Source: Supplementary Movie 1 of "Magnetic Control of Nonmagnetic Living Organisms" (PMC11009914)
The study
The authors suspend living, essentially nonmagnetic organisms in a dilute water-based ferrofluid (about 0.5% by volume Fe3O4 nanoparticles) and test whether external magnetic fields affect their orientation or position.

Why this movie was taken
It belongs to the uniform-field experiments. Wild-type (N2) C. elegans larvae swim in a droplet of ferrofluid between a glass slide and a coverslip, 0.5 mm apart, placed between two coils that give a quasi-uniform field of H = 3000 A/m. The nearby text discusses L2 larvae, but the title card says only "larvae". Single-panel bright-field view, with no fluorescent marker; worms are dark, curved or straight thin shapes on grey. The file opens with a title card. A label at top right gives the field state (it reads OFF in the last frame), and a clock is at top left (last frame 00:01:09.489). The setup drawing puts the field along x, presumably horizontal here, but no arrow is visible in the frames supplied. Scale bar 50 µm.

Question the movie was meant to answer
Does a uniform magnetic field change the body orientation or swimming of the larvae, and if so, how?

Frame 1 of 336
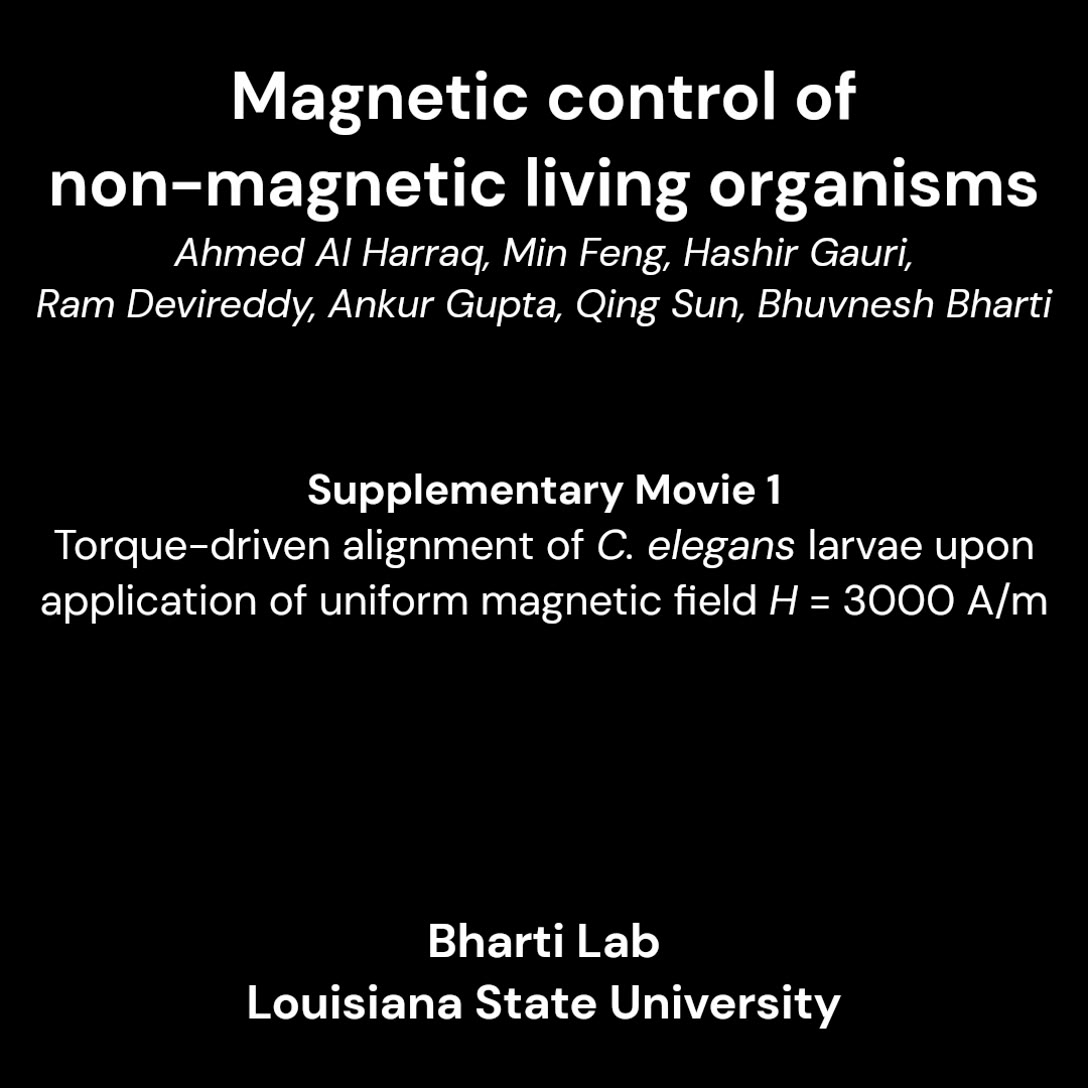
The system is a group of wild-type C. elegans larvae swimming in a thin layer of dilute ferrofluid. Each larva is a slender tube in a flexible cuticle, held firm by internal pressure. In other work on swimming worms, motor neurons contract dorsal and ventral body-wall muscles in alternation, so bends travel along the body and push against the liquid; proprioceptive feedback keeps the rhythm, and without a cue heading wanders.

The larva's tissue is essentially nonmagnetic, but the surrounding Fe3O4 suspension magnetizes, so the worm acts as an elongated magnetic hole. A uniform field should exert almost no net pull on it, yet its long shape should feel a torque turning it parallel to the field. That torque must compete with muscle-driven bending and viscous drag. Passive rotation should need no sensing, whereas a behavioural response would run through neurons; magnetic orientation by adult C. elegans has been reported but is disputed, so steering remains an alternative to keep in mind.

No larva is visible yet: this frame is a title card, which announces torque-driven alignment at 3000 A/m. That is the authors' conclusion, not evidence. The larvae's starting orientations and swimming vigour, ideally with the field off, are the baseline still needed.

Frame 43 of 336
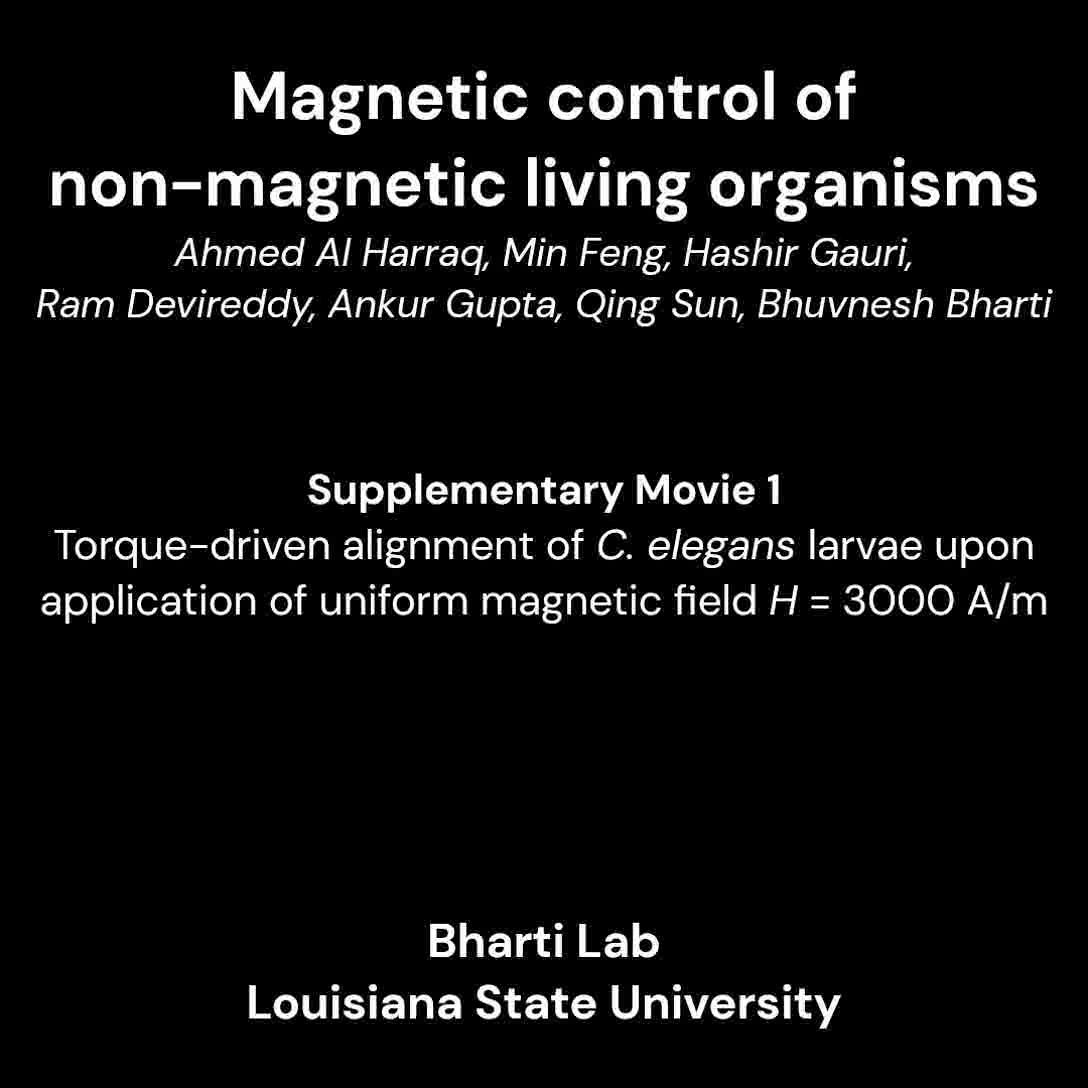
The larvae are still out of sight: the title card fills this whole interval, so nothing has been learned yet about their orientation, bending or response to the field, and the field-off baseline is still missing.

When the larvae appear, their body shape should help separate the two explanations. If the magnetized suspension simply turns them, living larvae should rotate toward the field axis while their muscles keep bending them at much the same rhythm, with heads ending up facing either way along that axis, because the torque on a magnetic hole does not distinguish head from tail. If neurons were steering, the larvae would more likely reorient through altered head bends, reversals or sharp turns. These are predictions, not observations, and a motionless or dead larva turning in the same way would be the stronger test of passive rotation.

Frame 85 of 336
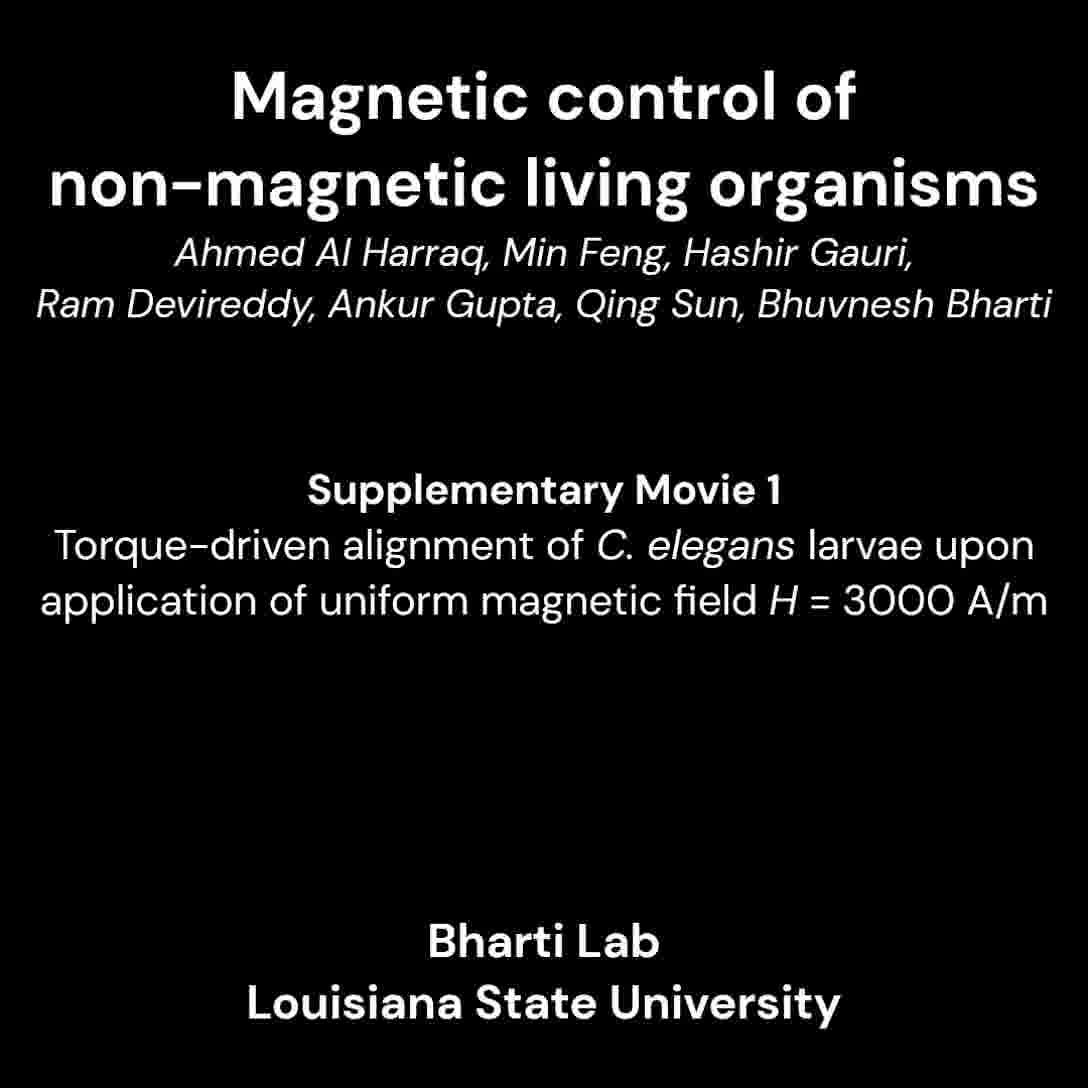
The larvae have still not appeared: the title card fills this interval too, so their swimming, their headings and any response to the field remain unknown, and neither explanation has gained or lost support. The unchanged card says nothing about how long the animals have spent in the ferrofluid or in the field.

One further test will come from switching the field off. If magnetic torque alone holds the larvae in line, it should vanish with the field, and nothing in a passively turned body would pull it back to its old heading. Larvae that are still swimming should then lose alignment gradually, as their own bends and turns scatter them, while a motionless larva would probably stay roughly where it was left, apart from drift. This is an expectation, not something seen so far.

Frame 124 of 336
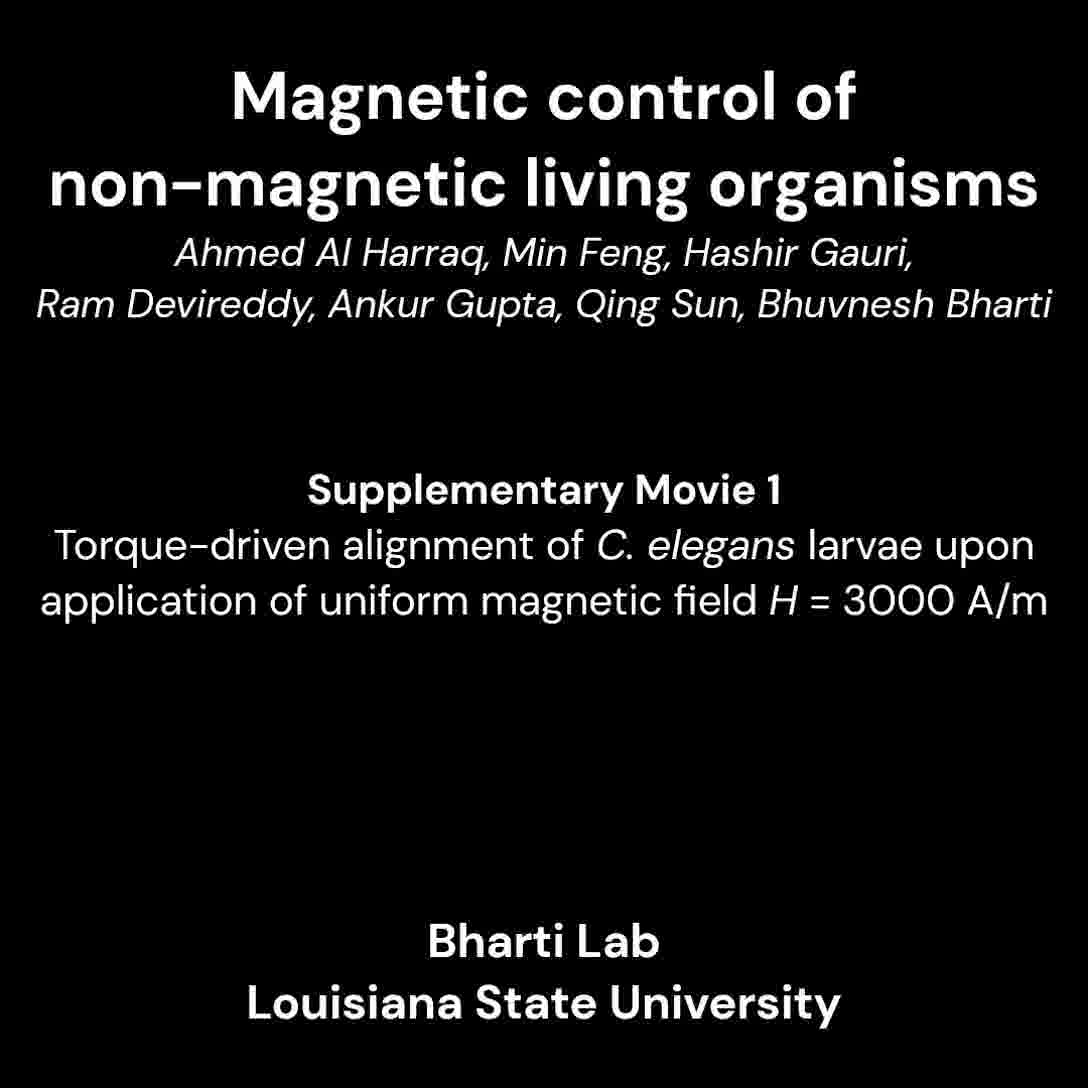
The larvae remain out of view behind the title card throughout this interval, so their swimming, posture and orientation are still unknown. The field-off baseline is also still missing, and neither passive rotation nor neural steering gains or loses support.

One more expectation can be checked when they appear. A larva's own muscles set how elongated its body is from moment to moment, so the magnetic torque should probably be strongest when it is nearly straight and weaker when it is curled into a tight C, because a curled body has less of a long axis to turn. Vigorous swimmers would then wobble about the field direction rather than lock onto it, and alignment would be best judged from the average body axis over several bends, not from a single posture.

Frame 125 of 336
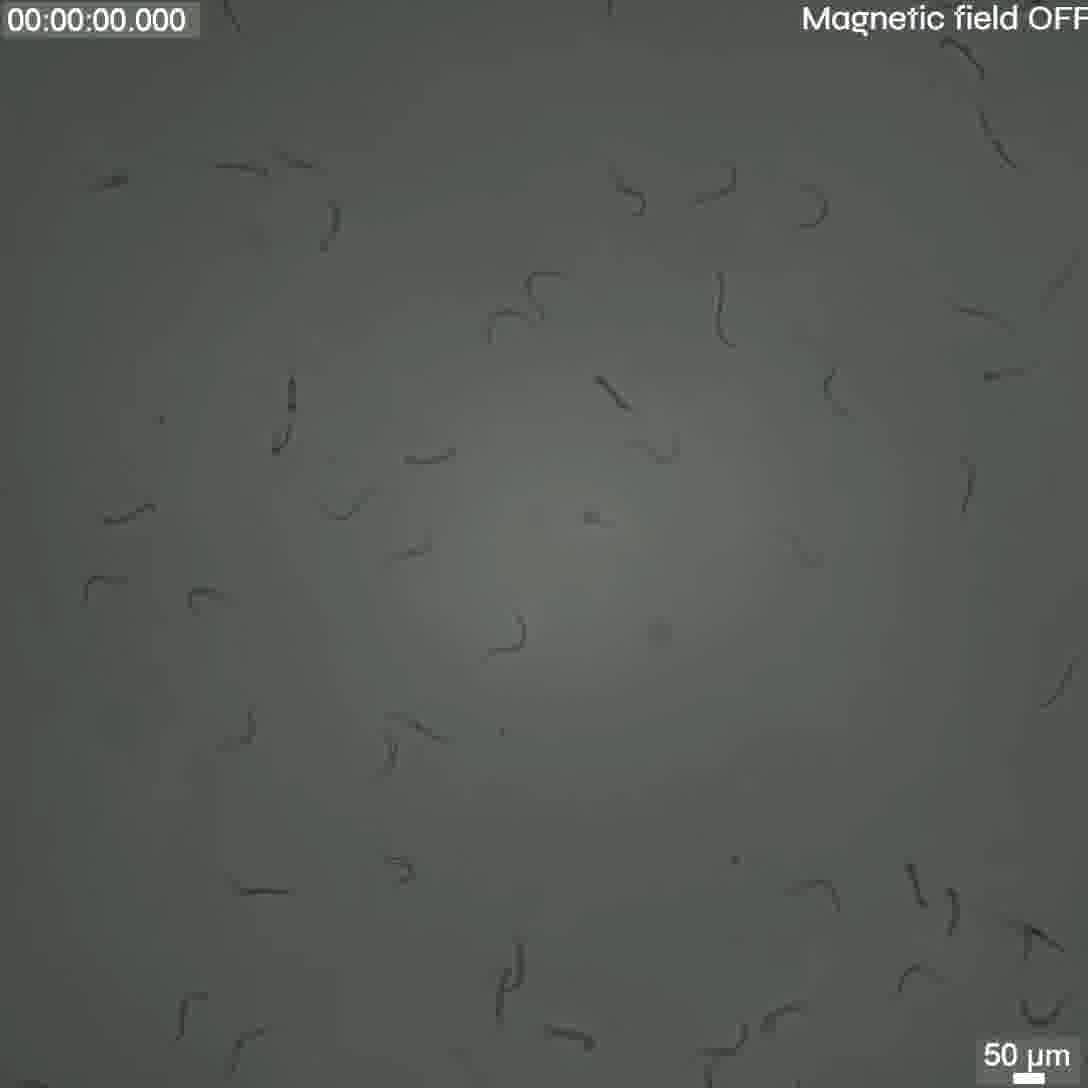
With the field off, the larvae lie in many directions with no obvious shared axis. This is the baseline that was missing, and it is what independent swimmers with no common orienting cue should look like. Several dozen animals are in view, some nearly straight and others in C, hook or S shapes. Body-wall muscles are therefore probably contracting on different sides and at different phases in each larva, as expected if each animal's own motor circuit sets its rhythm. One instant cannot show beating or speed, though the curved postures argue against a mostly rigid, dead population.

Larvae appear to occupy different depths of the liquid layer, as some are sharp and others faint, so the shortest outlines may be animals tilted toward the viewer. Against the scale bar most bodies span only about 75–120 µm, less than the roughly 200 µm of a newly hatched L1 [PMC10939432], so I would not stage them from this view.

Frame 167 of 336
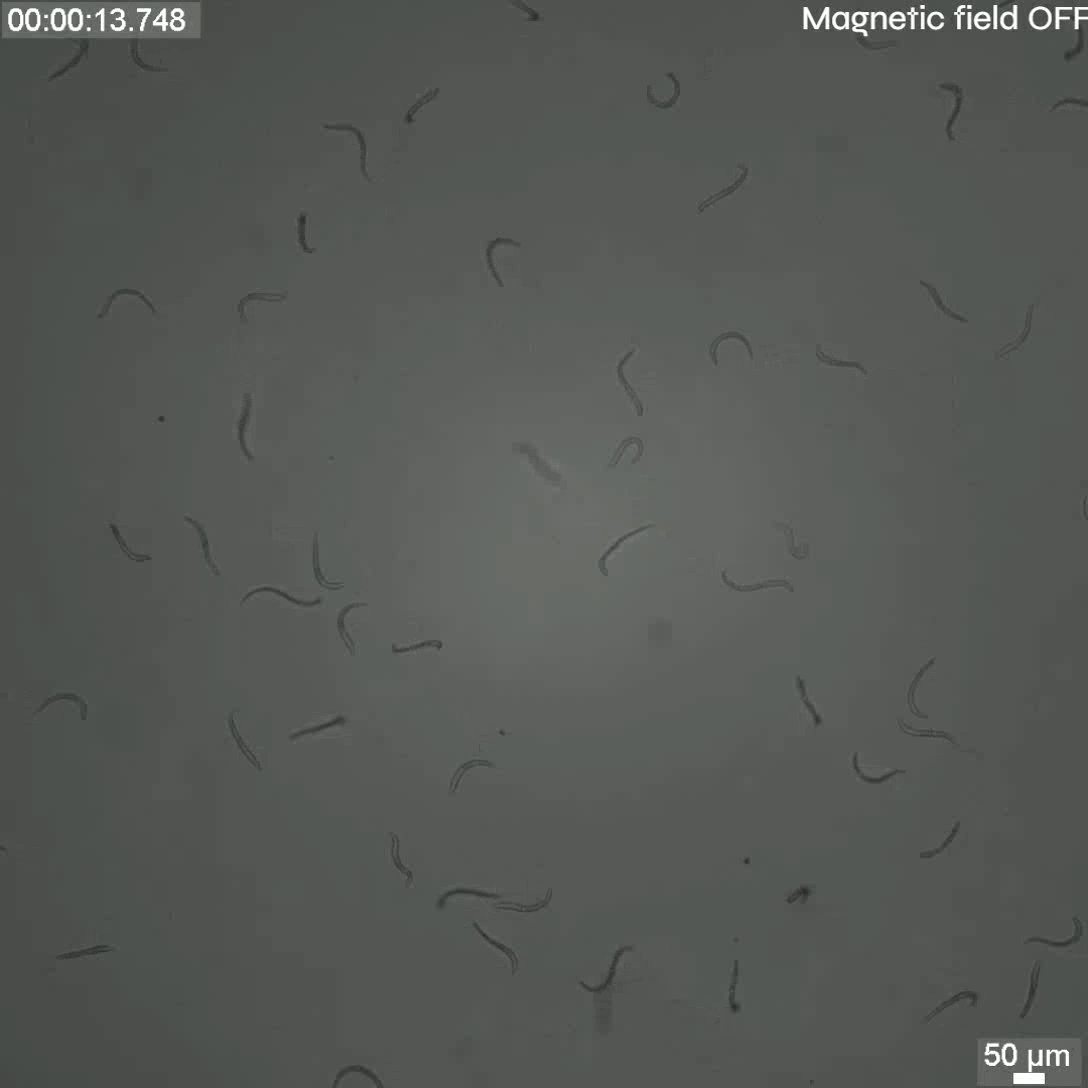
With the field still off, the larvae swim vigorously, and over about 14 s they reshuffle across the droplet without settling on a common axis. Bodies form arcs, S-shapes, hooks and even a nearly closed ring, and these postures keep changing, so body-wall muscles are actively bending the animals, which shows the ferrofluid has not paralysed them. The mixed headings and phases fit independent motor rhythms rather than a shared current. The samples, over 2 s apart, are too sparse to measure beat rate, since swimming bends in water typically repeat about once a second or faster.

One faint larva right of centre stays almost in place while nearby animals come and go; it may be stuck to the glass. The blurred larva near the centre and the stubby one lower down still suggest depth and tilt, but many faint outlines in the earlier frame were probably a compression effect, as bodies are now sharper. This strengthens the baseline: without a field, active swimming keeps headings scattered.

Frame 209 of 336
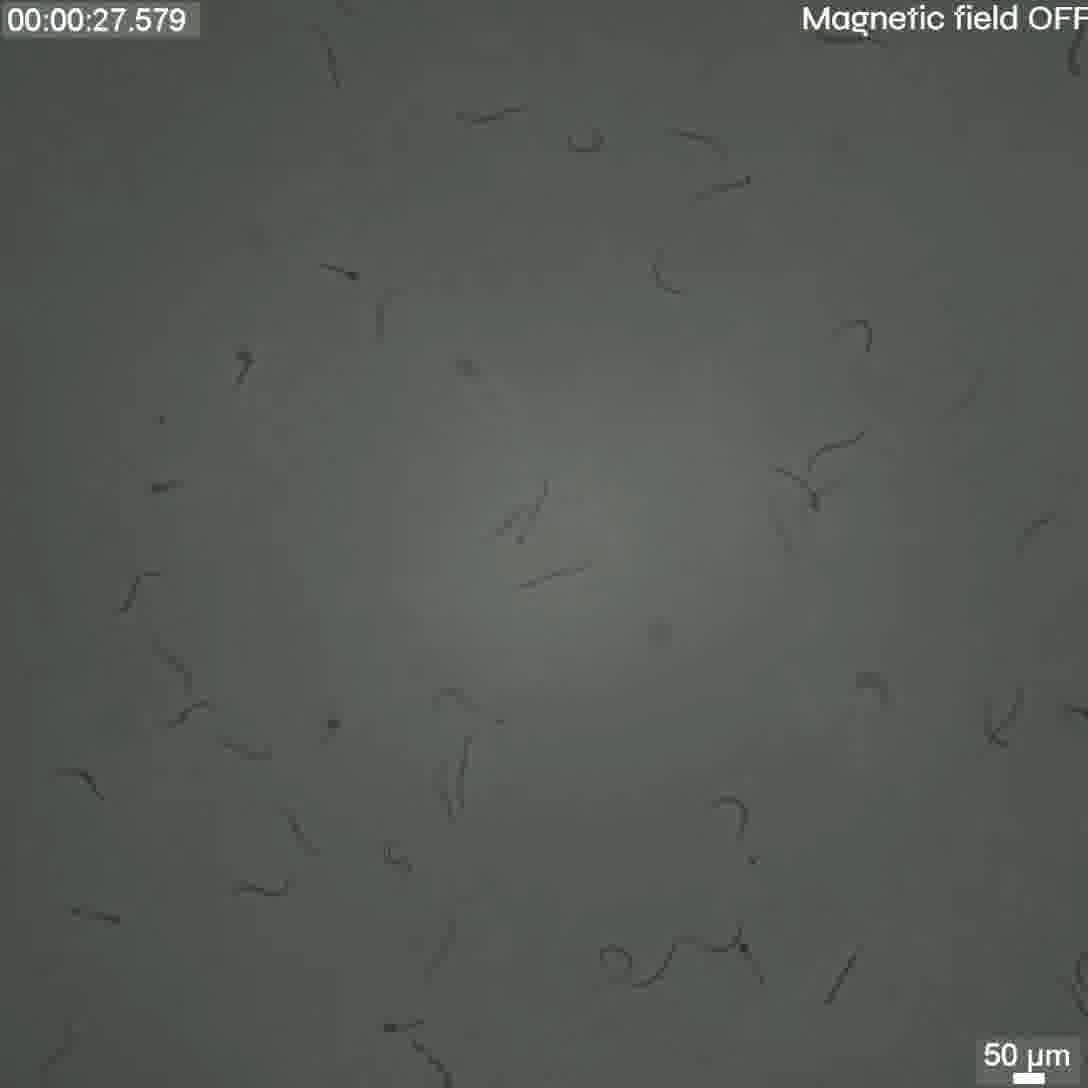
With the field still off after nearly 28 s, the larvae keep swimming and still share no body axis: near-straight animals point in widely different directions beside others bent into hooks, S-shapes and a nearly closed ring. Their muscles and motor circuits are evidently still working in the ferrofluid, with no obvious waning of bending, so any later alignment should not be put down to larvae that had already gone limp.

Small specks among them barely shift over these 14 s while the larvae trade places. That favours self-propulsion over a droplet current, unless the specks are stuck to the glass. Larvae cross and overlap but form no lasting clump, so some probably pass at different depths; brief contacts may also deflect headings. The faint larva right of centre remains near its spot, supporting attachment. The current fading is compression, not larvae becoming transparent.

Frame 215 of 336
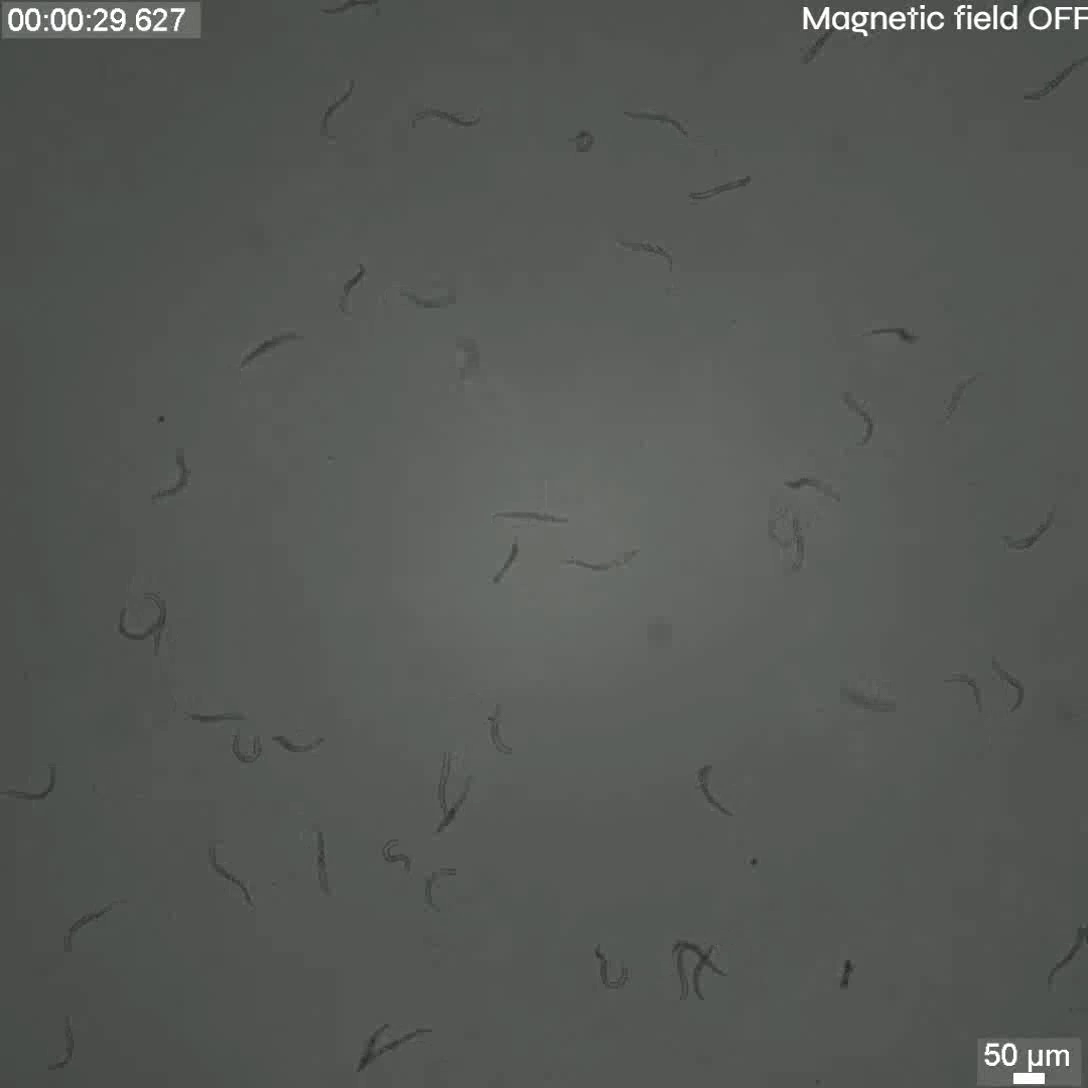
With the field still off, the larvae keep thrashing, and the half-second steps now show single animals reversing their bend. One larva below and right of centre goes from convex on one side to convex on the other by 28.1 s and back by 28.6 s, as expected if dorsal and ventral muscles alternate. That fits a cycle of about 1 s, though faster beating could look the same at this sampling. It stays within about a body length, so much of this bending gives little net travel.

Two touching larvae in the lower part of the group curve the same way, then bow apart into a ring, then form a V. Contact has not locked their rhythms together, at least over 2 s.

One nearly straight larva near the upper group barely changes shape or heading, so it may be quiescent, dead or stuck. If it is free, it could test passive rotation once the field comes on. The supposedly attached larva right of centre coils and uncoils in place, so it is alive.

